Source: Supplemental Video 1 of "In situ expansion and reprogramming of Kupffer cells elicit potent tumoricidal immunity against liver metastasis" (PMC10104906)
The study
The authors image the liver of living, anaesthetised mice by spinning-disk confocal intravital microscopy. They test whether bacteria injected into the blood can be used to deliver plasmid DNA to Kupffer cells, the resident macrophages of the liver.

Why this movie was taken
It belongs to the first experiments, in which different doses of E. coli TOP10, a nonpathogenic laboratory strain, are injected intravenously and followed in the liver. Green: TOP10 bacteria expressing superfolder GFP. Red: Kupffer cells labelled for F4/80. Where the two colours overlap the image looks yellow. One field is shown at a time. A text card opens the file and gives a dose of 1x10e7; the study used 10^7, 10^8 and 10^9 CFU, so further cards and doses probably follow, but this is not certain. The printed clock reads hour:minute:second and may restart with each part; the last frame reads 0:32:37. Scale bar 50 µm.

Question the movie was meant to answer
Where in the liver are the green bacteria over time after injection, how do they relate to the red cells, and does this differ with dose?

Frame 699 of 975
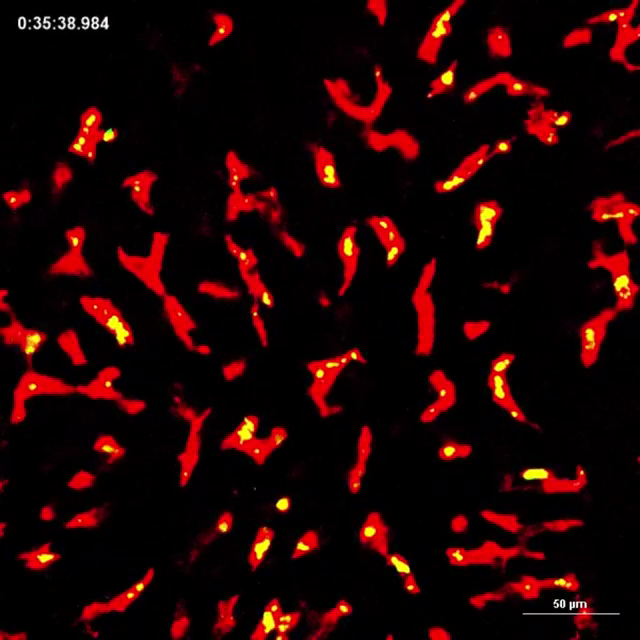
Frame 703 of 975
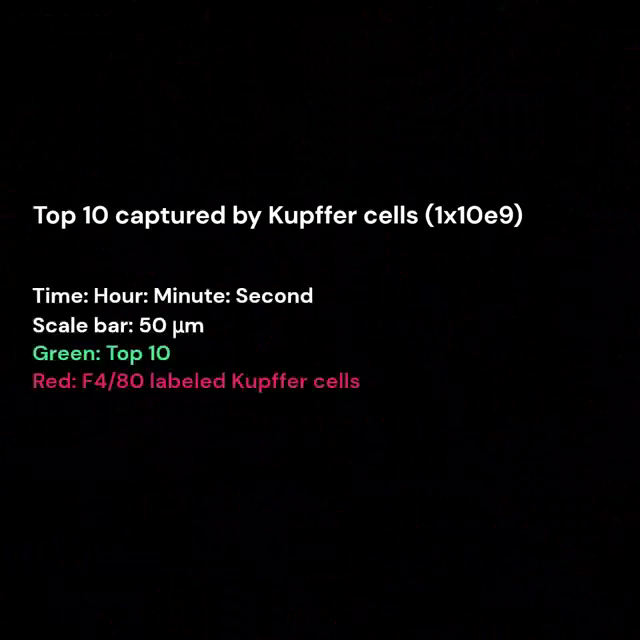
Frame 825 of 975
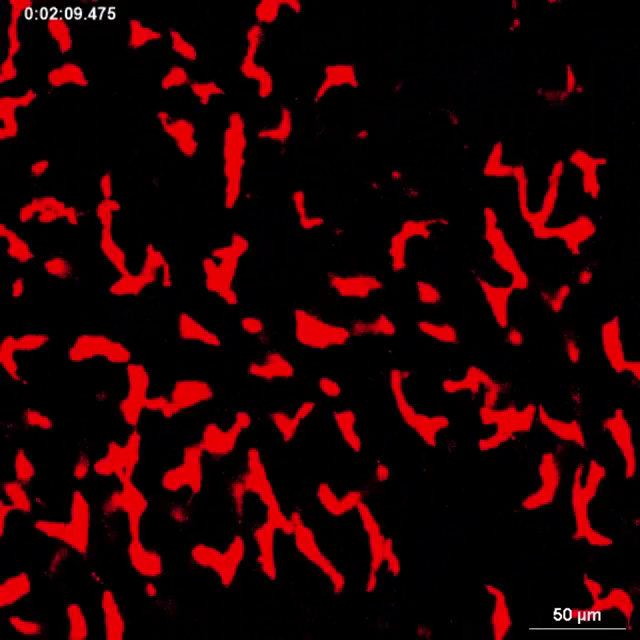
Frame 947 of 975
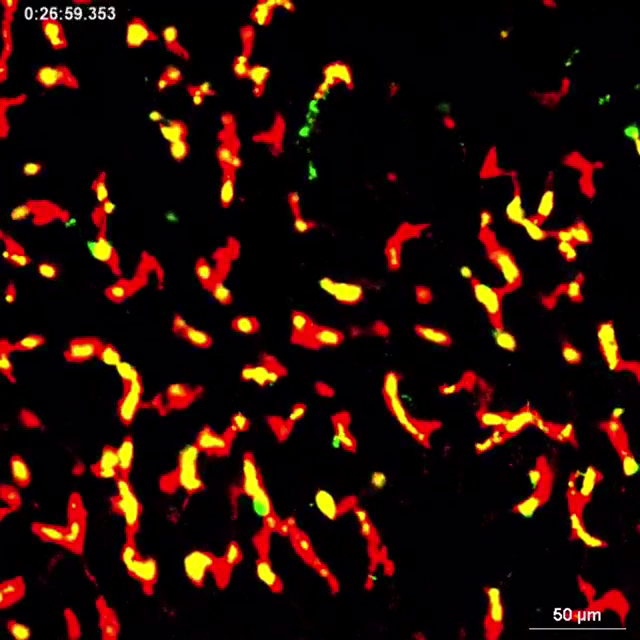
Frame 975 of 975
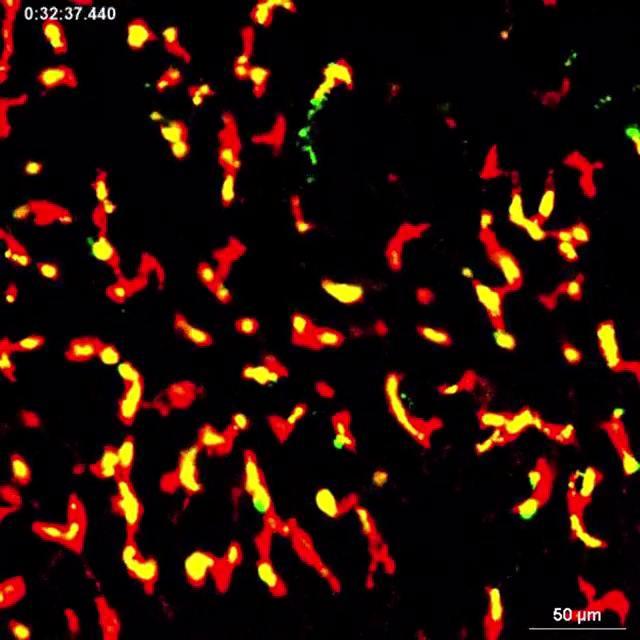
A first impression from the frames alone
At 10^9 a fixed beaded line of bacteria forms where no F4/80 was visible at baseline, suggesting a second, slower capture surface. Seen: at 2:09 the gap between the two macrophages has no F4/80. At 9:27 beaded sfGFP lines run down from the curved macrophage, including a shorter parallel one. By 15:20 the short one is gone, but the longer one keeps its place to 32:37. A few separate spots also persist in the macrophage-poor patch. Known: sinusoidal endothelium, platelets and neutrophil traps can hold particles or bacteria. Inference: where macrophages are sparse and the dose is high, endothelium or another unlabelled surface may act as a backup trap. The bead spacing could mark discrete adhesion sites or an unlabelled cell process. One convincing string is too few to generalise.

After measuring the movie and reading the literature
A string of bacteria that slides beside a macrophage
At the highest dose, one string of bacteria settled next to a liver macrophage where no macrophage stain was visible and stayed to the end of the movie, but its lower part slid several micrometres towards that cell twice while the surroundings stayed almost still, so it was not simply fixed to the vessel wall bead by bead.

What is missing comes first: nothing in this movie labels endothelium, platelets, DNA or fibrin, and flow is not resolved. What holds the bacteria cannot be tested here.

At 10^9 CFU most green is on F4/80-positive macrophages. One clear exception, a beaded string, lies below a curved macrophage in the sparse upper area, over tissue with no F4/80 at baseline even at eightfold gain. Its colour resembles bacteria elsewhere, away from macrophages. It remains to 32:37, shrinking slowly. No such string appears in the two lower-dose fields or in the ClearColi movie. Of the two large persistent sites off the macrophages, the other becomes partly F4/80-positive.

The reader called the string fixed and suggested slow capture on a second surface. The lower bead is not fixed: it slid about 9.5 um towards the macrophage in 849-865 and then returned, and about 7 um in 967-973. None of 57 and 70 control patches moved as far. The upper piece moved only about 3.7 um in the first event, just above the control maximum, and not in the second, when a remnant also stayed in place. So I can say that part of the string is mobile, not that it is one elastic strand. Between events it was still for about 18 minutes.

Nor is slow capture shown. Green rose from none to near its plateau within about 23 seconds, a jump matched by 1 of 73 control patches. It then dipped by about a third and refilled, with material shifting from the lower to the upper half until about frame 853. That dip weakens the idea of a single preformed strand arriving. Afterwards there was no further growth.

I favour, at about 0.45, a mobile strand or aggregate lodged in the sinusoid. A fixed surface, a dim macrophage process, and a bacteria-carrying leukocyte all remain possible; a mixture of adherent upper part and mobile lower bead is not excluded. A little red appears late in the upper string.

The paper prints this field in Supplemental Figure 1A, string included, without pointing it out. Supplemental Figure 4C shows a shorter thread on a Kupffer cell, gone by 30 minutes. Its count of about 95% of bacteria in TIM4+ Kupffer cells leaves room for such an exception. VWF-anchored liver NETs and, by a review, platelet help and endothelial capture are known. What is left is one string's motion and timing: a small lead.

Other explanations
1) Bacteria bound to endothelium or another fixed unlabelled surface: for, F4/80-negative, ~27 min persistence, long stillness, upper piece static in event 2, upper half filled over ~90 s; against, the lower bead's two slides and no later growth. A mixture (upper part adherent, lower bead mobile) is not excluded. ~0.2.
2) Dim or out-of-slice macrophage process carrying bacteria: for, continuous with the leg, clipped compressed display, process movement could give the sliding, small late red (3 to ~30 px); against, R/G unchanged for most of it, no baseline red. ~0.17.
3) Unlabelled leukocyte(s) carrying the lower bead: for, ~3 um/min, bead moves without the upper piece; against, the line appears within ~23 s, and the paper counts almost no bacteria in neutrophils. ~0.13.
4) Drift, focus or splice: against, registration, sharpness, controls; local out-of-plane shift cannot be fully excluded. ~0.05.
Early NETs would belong to the strand class; onset looks early and published liver NETs are at hours.

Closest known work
Nearest: PMC10104906 (opened), which prints this string (Supp Fig 1A) and a similar shorter thread (Supp Fig 4C); left as new is only the measured motion and timing. Nearest independent: PMC4389265 (opened, passages): MRSA in mouse liver, KCs catch most bacteria, NETs anchor in sinusoids through VWF and platelets encase KC-caught S. aureus; same: additional intravascular material near KCs; differs: organism, hours, no moving bacterial strand in passages read. PMC13722319 (opened, review): platelets with KCs, and its reference list gives Wang 2023 on sinusoidal endothelium in vaccine-elicited capture; that paper and Wong 2013 (PMC4972575, not open) were not read. PMC12705745 (opened, passages): pneumococci tether to KCs; no string. PMC6443961 and PMC3197598 (abstracts only): VWF-mediated aggregation; agglutination in blood.

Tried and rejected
Tissue drift: rejected by local references and control patches. Baseline F4/80 along the string: not found. My own earlier claims withdrawn: the whole string moving in both events, displacement graded with distance as evidence of elasticity, and a clean one-step arrival; my earlier comparison with whole-field macrophage gain (0.26) was unfair and is replaced by equal-type patches. Lower-dose test used a wrong um/px (0.88; true ~0.52), making it more permissive, still negative. A check's early onset tail is spurious (timestamp pixels). Bead spacing not interpreted because of compression.

